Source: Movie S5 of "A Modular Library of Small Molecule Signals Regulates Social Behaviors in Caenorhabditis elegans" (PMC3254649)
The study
The authors look for small molecules released by the nematode Caenorhabditis elegans and test how worms behave towards synthetic samples of them. The molecules here are ascarosides, with or without an added indole group.

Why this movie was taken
It is one of the spot assays in which two compounds are given together, the indole ascaroside icas#3 (1 pmol) and the non-indole ascaroside ascr#3 (12 pmol), close to the ratio the worms make. Wild-type (N2) young adult hermaphrodites move freely on an agar plate. The mixture was put in the small black circle on the left (zone A); the small circle on the right is taken to be the solvent control (10% ethanol in water). Zones B and C are concentric areas around zone A and are not drawn. The X marks at top and bottom are where worms are placed at the start. Grey-scale view, no fluorescent marker. Plays at 40× actual speed; no clock or scale bar.

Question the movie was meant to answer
How do hermaphrodites move in and around the treated circle compared with the control circle, and where do they spend their time?

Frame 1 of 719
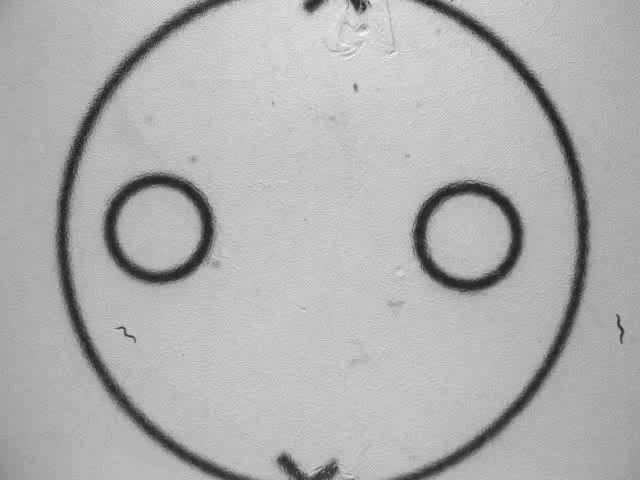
The system is a small population of adult hermaphrodites reading chemical signals of the kind their own species releases. Each worm crawls by passing alternating dorsal and ventral muscle bends along its body, while sensory neurons in the head sample the agar. From other work, ascarosides bind G-protein-coupled receptors on such neurons, and interneurons convert that input into changes in speed, reversals and turns. A worm can therefore collect at a source by steering toward it, or by slowing and turning back once there; it can also avoid it. Elsewhere, ascr#3 at sufficient dose repels hermaphrodites, partly through the ADL neurons, whereas indole ascarosides attract them at very low amounts. Offering 12 pmol ascr#3 with 1 pmol icas#3 therefore asks which signal governs behaviour when both arrive together.

At this moment neither spot holds a worm. Two animals are clearly visible: one lies inside the arena a short way from zone A, the other outside the large ring on the control side. Both hold the S-shaped bends of crawling worms, and neither is at a start mark, so they have probably already dispersed. One frame gives no heading or speed, and the nearer worm's position could be chance, so there is no evidence of preference yet.

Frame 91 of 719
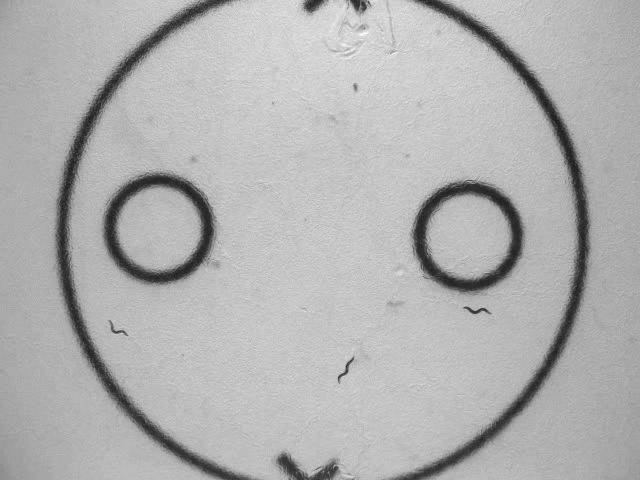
The worms are in two locomotor states: two travel in long runs, while the one near zone A stays local. The worm that began outside the arena crosses the control circle and leaves by the opposite side without pausing. A third enters from near the upper start mark and crosses the centre until its nose meets the body of the crossing worm just outside the control circle. It then backs up by up to about half a body length while the other crawls on, and afterwards resumes forward and passes beneath the control circle. A head-on touch is enough to explain this: in other work, nose-touch neurons such as ASH and FLP excite the backward command interneurons (PMC3145979). The reversal therefore need not report any chemical. Brisk passage across the circle is what solvent should produce if the head neurons detect nothing that triggers slowing or turning.

The worm near zone A shifts back and forth by nearly a body length with almost no net progress, as alternating forward and backward crawling would do. Diffused compound may be promoting local dwelling, but this worm also looks smaller and paler, so age or poor health could explain it. No worm is seen inside zone A, so attraction remains untested.

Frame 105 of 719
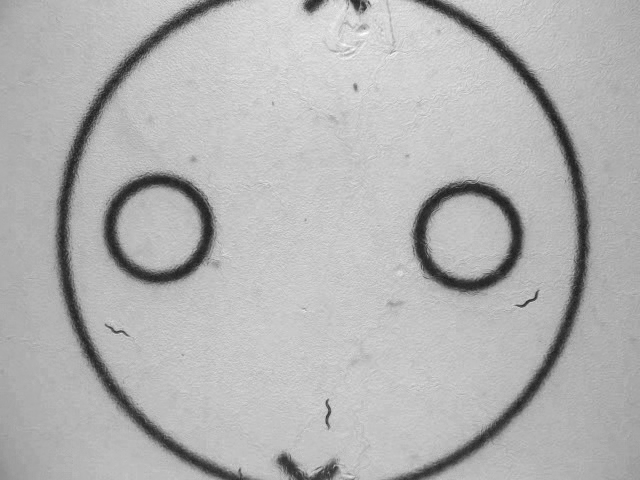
The two travelling worms stay clear of zone A, and both slow down, showing that N2 hermaphrodites change speed without reaching the treated spot. One passes beneath the control circle and keeps crawling outward, its path bending upward around the circle's far side at a reduced pace. The other heads toward the lower start mark, straightens its course, then almost stalls about a body length short of it. Its body keeps a wave while progress falls, so this is probably a spontaneous pause or the lead-in to a reversal; traces left where worms were placed could also contribute. Slowing alone is therefore weak evidence of ascaroside sensing.

The worm near zone A gains almost no ground, yet its hooked body opens into a shallow wave. Its muscles are active, so it is not immobile, though local dwelling and poor health both remain possible.

A dark tip at the large ring beside the lower start mark is probably a fourth worm arriving. Zone A remains empty.

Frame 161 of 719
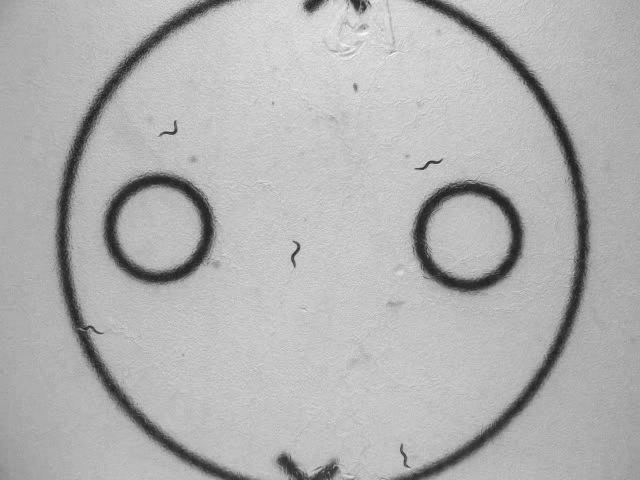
An N2 hermaphrodite now makes the closest approach to zone A so far and loses speed just outside it. It enters past the upper edge of the arena and runs toward the treated circle. It then nearly stops short of the rim, its body sharply hooked. Head neurons could be detecting diffused ascaroside and biasing the motor circuit toward slowing or a turn. But the worm rounding the control circle also slows briefly, then resumes its run over the top toward the centre, so this stop could be spontaneous.

The fourth worm, confirmed as it crosses the lower ring, runs past zone A through the centre without turning toward it. The worm that stalled near the lower mark crawls on past it and out, so that was a pause; a worm near there at the end may be the same one returning.

The local worm slowly crawls outward to the large ring, weakening the idea that compound was holding it near zone A. Zone A stays empty.

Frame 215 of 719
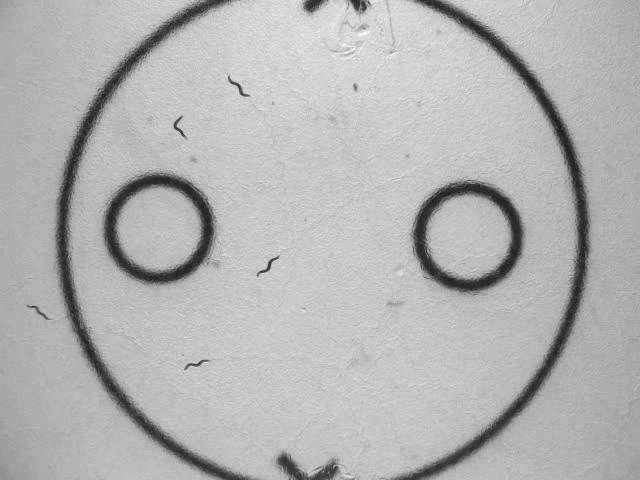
The worm above zone A goes from a brief stop into local search and then into near-immobility, which a spontaneous pause explains less well. In the first part of the interval it backs off, creeps in again, backs off once more and swings its head to the other side, so its forward and backward circuits alternate; in other work, sensory input reaches command interneurons such as AVA to trigger reversals. Its head can be identified, because the end that led it toward the circle still faces the circle. That head comes within a body length of the rim once; then the midbody settles about one and a half body lengths out and its movement falls to about a third. Diffused ascaroside may be holding the worm here, perhaps with attraction and repulsion in balance, but one worm cannot show that.

Other hermaphrodites keep running. The central worm climbs past zone A, slows, then veers up and away. The worm from the control circle crosses the centre toward zone A's lower side, and the lower worm curves beneath it. Four worms now occupy the treated half, a suggestive bias, yet zone A remains empty.

The former local worm finally leaves the arena after stalling at its ring. A sixth worm passes outside on the control side.

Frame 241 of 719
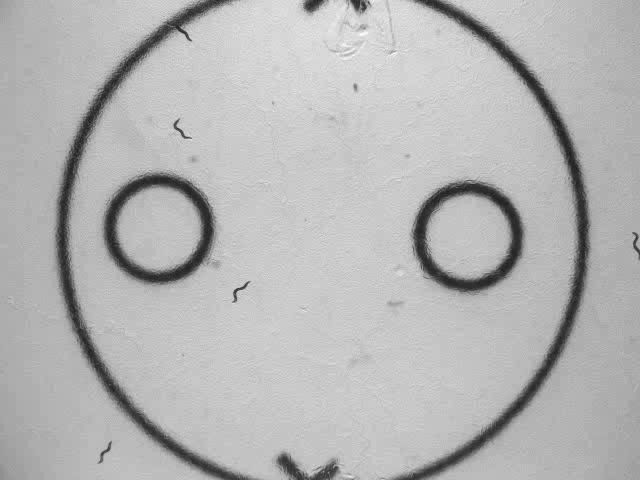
A second hermaphrodite has now switched from running to local dwelling near zone A. The worm that crossed from the control side advances past the treated circle's lower side, then backs up, edges forward and backs up again, its nearest point staying about one and a quarter body lengths from the rim. Its leading end, the head, is the one pointing away from the control circle. Such short forward-backward alternation points to competition between the forward and backward command circuits. The earlier dweller, still above zone A, briefly straightens and then hooks again with little net travel. Two worms holding at similar distances on different sides makes a shared cue, such as diffused ascaroside, more plausible. Attraction from icas#3 checked by avoidance of ascr#3 would fit, but is a guess; spontaneous dwelling is not excluded.

The treated-half bias I suggested earlier weakens: the lower worm runs straight out across the large ring, and the upper runner reaches the ring and slows there. Zone A and the control circle both stay empty.

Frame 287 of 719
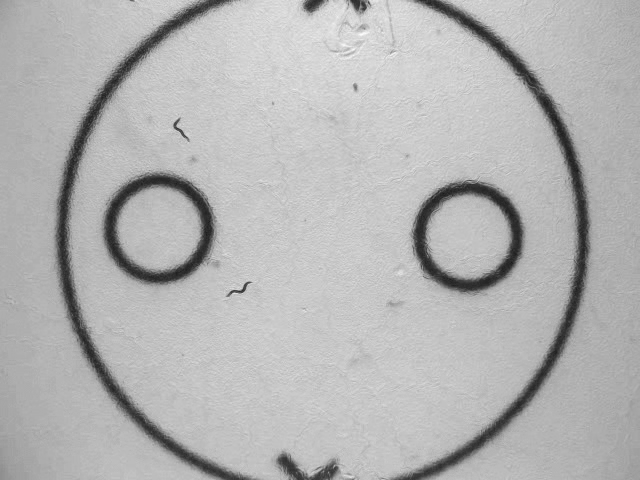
The two hermaphrodites near zone A persist in local dwelling while worms farther out keep running, so the difference looks more like a lasting behavioural state than a chance pause. The upper one barely shifts, only hooking and partly opening its body. The lower one creeps forward and swings its head up toward the treated circle, bringing it within a body length of the rim, then reverses by about two-thirds of a body length and drifts part of the way in again, as expected if forward and backward command circuits keep alternating. Approach followed by backing off is what avoidance at close range would produce, though one episode cannot show it. Both worms otherwise hold their midbodies about one and a half body lengths from the rim. Their similar distances on different sides fit a graded cue from the spot, but two worms cannot prove it, and spontaneous dwelling remains possible.

The worm slowed at the upper ring backs inward slightly, hesitates, then crosses out and leaves. The sixth worm crawls steadily up outside the control side and onto the large ring, where the ink now nearly hides it. Neither small circle is entered, so the worms are being retained near zone A, not collecting inside it.

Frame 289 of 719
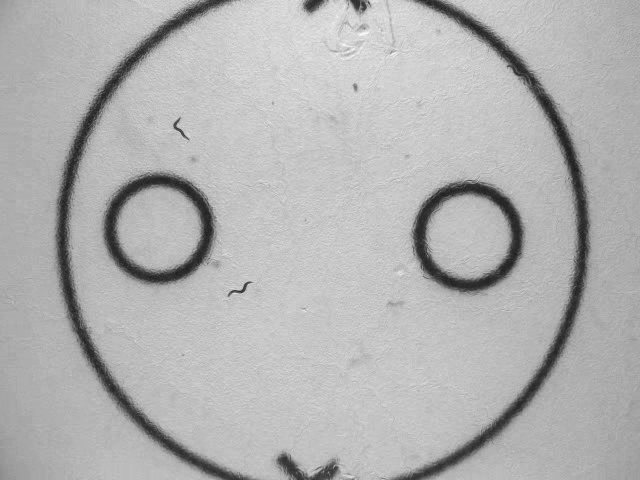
The sixth hermaphrodite is still in a run and is now entering the arena on the control side. One end of its body, presumably the head, emerges at the inner edge of the large ring while the rest still overlaps the ink, and the exposed part carries the bends of a crawling worm. It advances at the start of this short interval and then gains little, which is too brief to call a pause. Its heading across the ring does not point at either spot, so this entry is probably undirected exploration rather than a response to the ascarosides, and the control circle stays empty.

The two worms near zone A keep their places and almost the same posture; the lower one shifts no more than a fraction of its body length. That is consistent with continued dwelling, but so short a stretch adds no real evidence that icas#3 or ascr#3 is holding them.

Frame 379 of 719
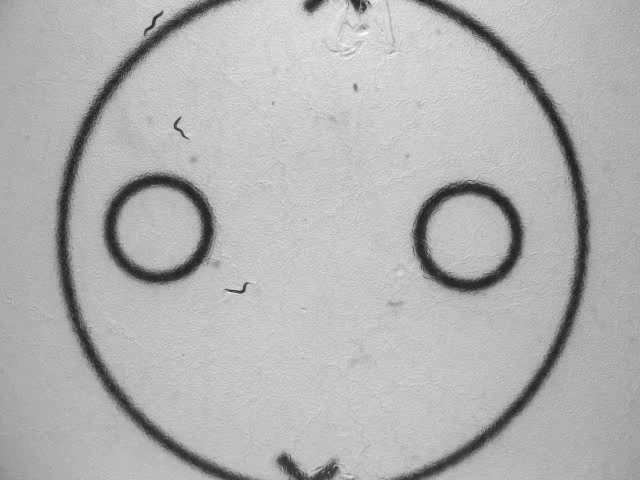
Both hermaphrodites near zone A are now in a low-mobility state: their muscles still bend, but they hardly travel. The upper worm was already this still and does not change further; its tail end and midbody stay in place while its head, nearer the treated circle, curls and straightens. The lower worm is the one that slows, its movement falling to about half of what it was; it hooks, reopens and finally straightens its head end along the lower side of the circle, shifting only a fraction of a body length. Such bending without travel suggests that forward drive is low, with the earlier run of reversals largely over, although brief movements could be missed. Diffused icas#3 and ascr#3 may be lowering locomotor drive together, but spontaneous dwelling or quiescence remains possible; both worms crawled in normally, so a lasting motor defect is unlikely.

The sixth worm, by contrast, skirts the inner edge of the large ring and exits near the upper start mark, supporting undirected exploration. A worm later appears outside the ring on the treated side, possibly one of those that left. Neither small circle is visibly entered, so evidence for retention near zone A grows in duration but still rests on two animals.

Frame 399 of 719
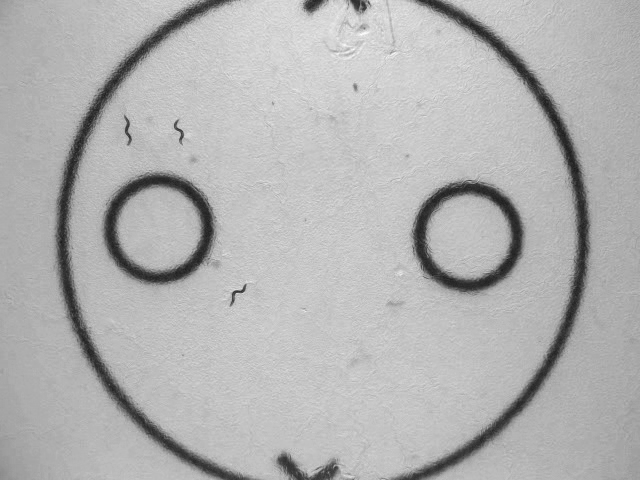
A newly arriving hermaphrodite adds a third test of whether worms slow near zone A, and so far it does not. The worm seen outside the large ring crosses it and runs down toward the treated circle's upper side at a steady to slightly rising pace, several body lengths in all, and it is still advancing as its head draws level with the upper dweller, about one body length from the rim. If its head neurons meet diffused icas#3 and ascr#3 at the distance where both dwellers hold, its forward drive has not yet fallen. A cue that simply stops every worm at that radius is therefore not supported; the worms may differ in state or sensitivity.

The two dwellers stay in place but remain active. The upper one unfolds its hook into a shallow S, with its head end moving slightly nearer the treated circle. The lower one swings its head, which had pointed along the circle's lower side, away and creeps a fraction of a body length, so its body is reoriented without real escape. Neither small circle is entered, so retention around the spot, rather than inside it, remains the better description.

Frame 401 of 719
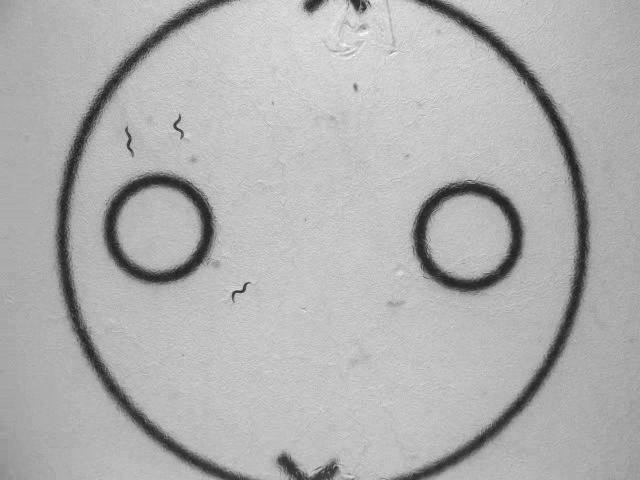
The newly arrived hermaphrodite is still in a forward run and now moves closer to zone A than either dweller. It advances by a little over a third of a body length, as fast as before, keeping its crawling wave, and its leading end is about two-thirds of a body length from the treated circle's rim. Diffused icas#3 and ascr#3, if detected here, have not stopped it, although this is inside the distance at which the other two settled.

Both dwellers shift slightly, tail first. The upper one slides by about a fifth of its body length away from zone A, and the lower one by less along its own axis. Because each worm's head is the end that led it in, these are brief backward steps, the backward circuit winning for a moment, and neither amounts to escape. Neither small circle is entered.

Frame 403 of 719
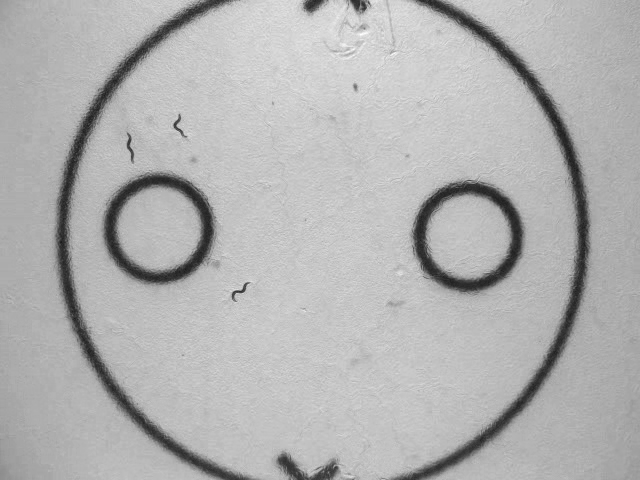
The newly arrived hermaphrodite continues its forward run toward zone A, so whatever icas#3 and ascr#3 reach its head neurons have still not stopped it or turned it back. It gains about a fifth of a body length, bringing its leading end to roughly half a body length from the treated circle's rim, while the body follows in a shallow crawling wave. This is little more than half the ground it covered in the previous interval of the same length, its first clear loss of speed, which could be early slowing as the cue strengthens or ordinary speed variation. Its heading points at the rim, but that alone does not show steering up a gradient.

The upper dweller swings its head sideways while its midbody stays put, probably a sampling sweep. Its outward slide does not continue, which argues against escape. The lower dweller only curls its head slightly. Neither small circle is entered.

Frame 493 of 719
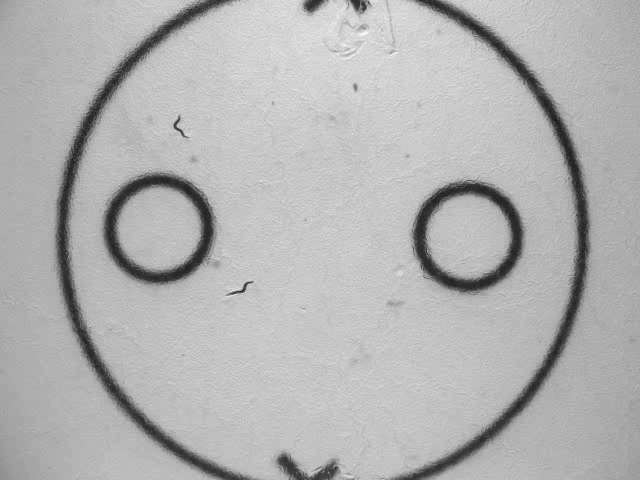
The third hermaphrodite now turns back short of zone A and leaves, the clearest avoidance-like response so far. It first reverses by about half a body length, edges forward again until its head is half a body length from the rim, then reverses a second time and folds its body sharply on itself, an omega-like turn that leaves it lying alongside the treated circle. After a short hesitation there it turns once more and runs outward at a fairly steady pace until it crosses the large ring and disappears. It never enters the circle. In other work, a reversal coupled to an omega turn is how the worm redirects itself away from a threat (PMC6062986). Head neurons meeting a rising dose of ascr#3, perhaps ADL as in other work, could switch the motor circuit this way; two reversals close to the rim make chance less attractive, but one worm cannot exclude it.

Both dwellers stay put, sweeping their heads without net travel. The upper one does not leave even as the third worm passes about a body length away. Worms near the spot therefore respond differently, perhaps through differing state or sensory adaptation. Retention near zone A still rests on two animals, and both small circles stay empty.

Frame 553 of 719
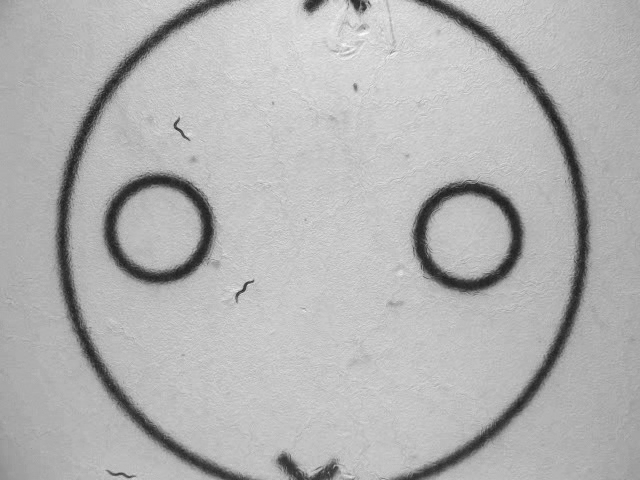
Both hermaphrodites near zone A remain in a low-mobility state with active but local movement. In each, the tail end barely shifts while the head bends and straightens; the lower worm's head swings back and forth before settling pointed away from the rim. These mobile ends are the ones that led each worm in, so the worms are probably still sampling the agar, with head and neck muscles active while the drive for full-body crawling stays low. That argues against paralysis. Diffused icas#3 and ascr#3 could sustain this state, but so could spontaneous quiescence.

A hermaphrodite outside the arena, possibly one that left, provides a contrast: it runs beside the large ring on the treated side toward the lower start mark. Yet its pace falls to about half along the way, far from zone A, so slowing alone is not specific to the spot. What distinguishes the dwellers is how long they stay. Both small circles remain empty.

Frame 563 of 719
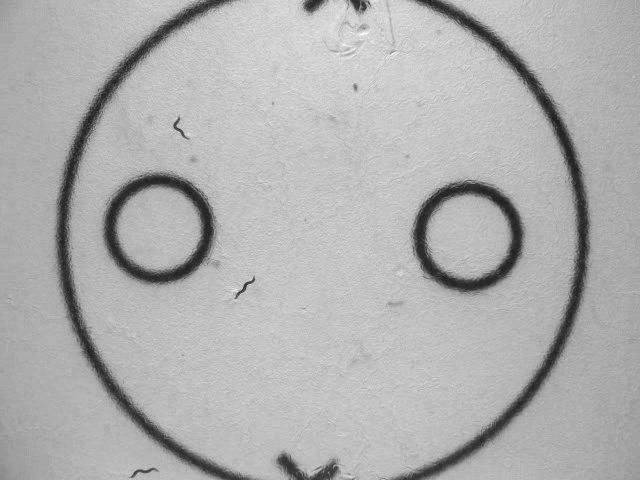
The hermaphrodites remain split between two locomotor states, with a crawler outside the arena and two dwellers near zone A. The outside worm passes a bending wave along its body and advances a little under one body length toward the lower start mark. It moves faster early and slower later, so its pace is fluctuating rather than collapsing into dwelling, which fits the ordinary variation in forward drive expected without a strong local cue.

The dwellers shift by only about a tenth of a body length. The upper one slides slightly toward zone A and back again, probably a small forward-backward alternation with no net gain. The lower one straightens its outward-pointing end and creeps slightly along its own axis, which lies across the direction to the spot, so the movement is neither approach nor retreat. Their muscles stay active while crawling drive stays low. Diffused icas#3 and ascr#3 could sustain this, but this short stretch adds little new evidence. Both small circles remain empty.

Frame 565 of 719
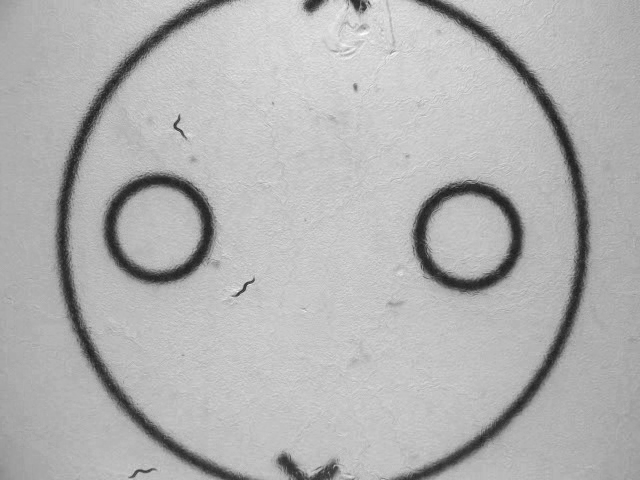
The hermaphrodites barely change over this very short interval, and the main hint is that the outside worm has stopped advancing. Its body keeps a shallow crawling wave but slips back by less than a tenth of a body length, away from the lower start mark it had been heading for. A pause or the first moment of a reversal would do this, as forward drive briefly gives way to backward drive, but the shift is too small to tell. If real, it shows again that forward runs can be interrupted far from zone A.

The dwellers remain in their low-mobility state. The upper one is practically still. The lower one curls its head while its midbody hardly moves. Neither approaches or escapes, so this stretch adds no real evidence about icas#3 and ascr#3. Both small circles stay empty.

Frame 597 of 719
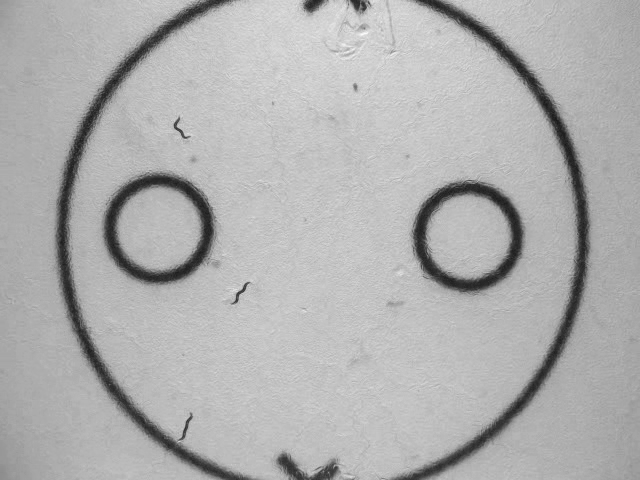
The outside hermaphrodite resumes its forward run and curves into the arena, so the slip I noted last time was at most a brief interruption. Its leading end swings from a course toward the lower start mark to one pointing inward, and the worm crosses the large ring, gaining about two body lengths at an uneven pace. Dorsal-ventral bending biased to one side would steer it this way. Diffused ascaroside could contribute to that bias, but the worm is still more than four body lengths from zone A's rim and heads somewhat to one side of it, so ordinary exploration explains the turn equally well.

Both dwellers remain in their low-mobility state. The lower one bends and straightens its outward end, creeping about a fifth of a body length without approaching or leaving the spot; the upper one mainly curls the end nearer zone A. The entering worm may become another test of retention. Both small circles stay empty.

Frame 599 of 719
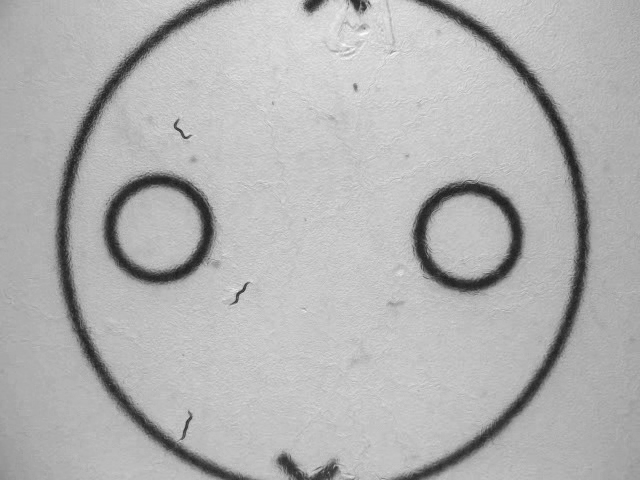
The hermaphrodites hardly change over this very short interval. The entering worm has nearly paused just inside the large ring: its leading end swings slightly and gains less than a tenth of a body length, while its shallow wave is kept. Forward drive may be dipping briefly, as in its earlier uneven advances, but the interval is too short to call this a stop, and it is still too far from zone A for the spot to be the likely cause.

Both dwellers stay in their low-mobility state. The upper one slips by a tiny fraction of its length, and the lower one slightly extends the end farther from the control circle, with no approach or escape. Winding crawl tracks stand out more clearly across the centre and near the control circle, but no worm passes there now. The sharper image is showing older paths, consistent with the earlier crossings. Neither small circle is occupied, so evidence about icas#3 and ascr#3 is unchanged.

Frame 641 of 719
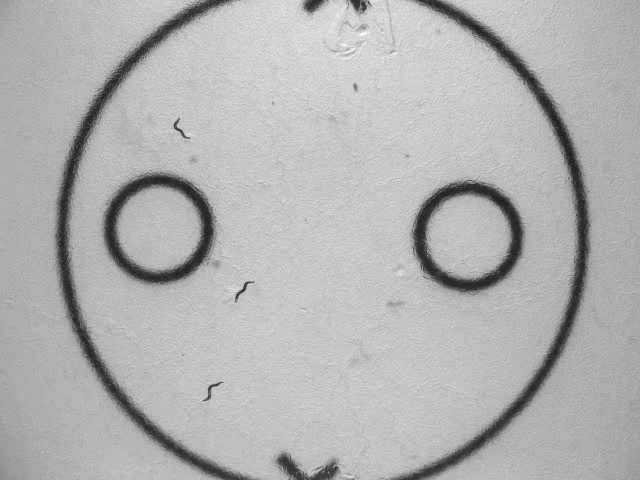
The entering hermaphrodite resumes forward crawling, so its near-pause was brief, but its drive is weaker and more broken than during entry. It gains about one and a half body lengths, fastest at the start, then in shrinking steps with a near-stop before a last small advance. Its bends continue throughout, so forward drive is probably dipping rather than the muscles failing. Diffused icas#3 and ascr#3 could cause this, yet the worm is still about three and a half body lengths from zone A's rim, and comparable slowing occurred outside the arena. Its path leads inward but toward the centre side of the spot, so it closes the distance without clearly steering at it.

Both dwellers remain in low mobility. The lower one creeps head first by about a tenth of a body length, then slips back tail first by about twice that, ending slightly behind where it began; the upper one only bends and straightens its head. Such small steps that cancel are what weak, alternating forward and backward drive would give. Three worms now occupy the treated half and none the control half, but one is still in transit. Both small circles stay empty.

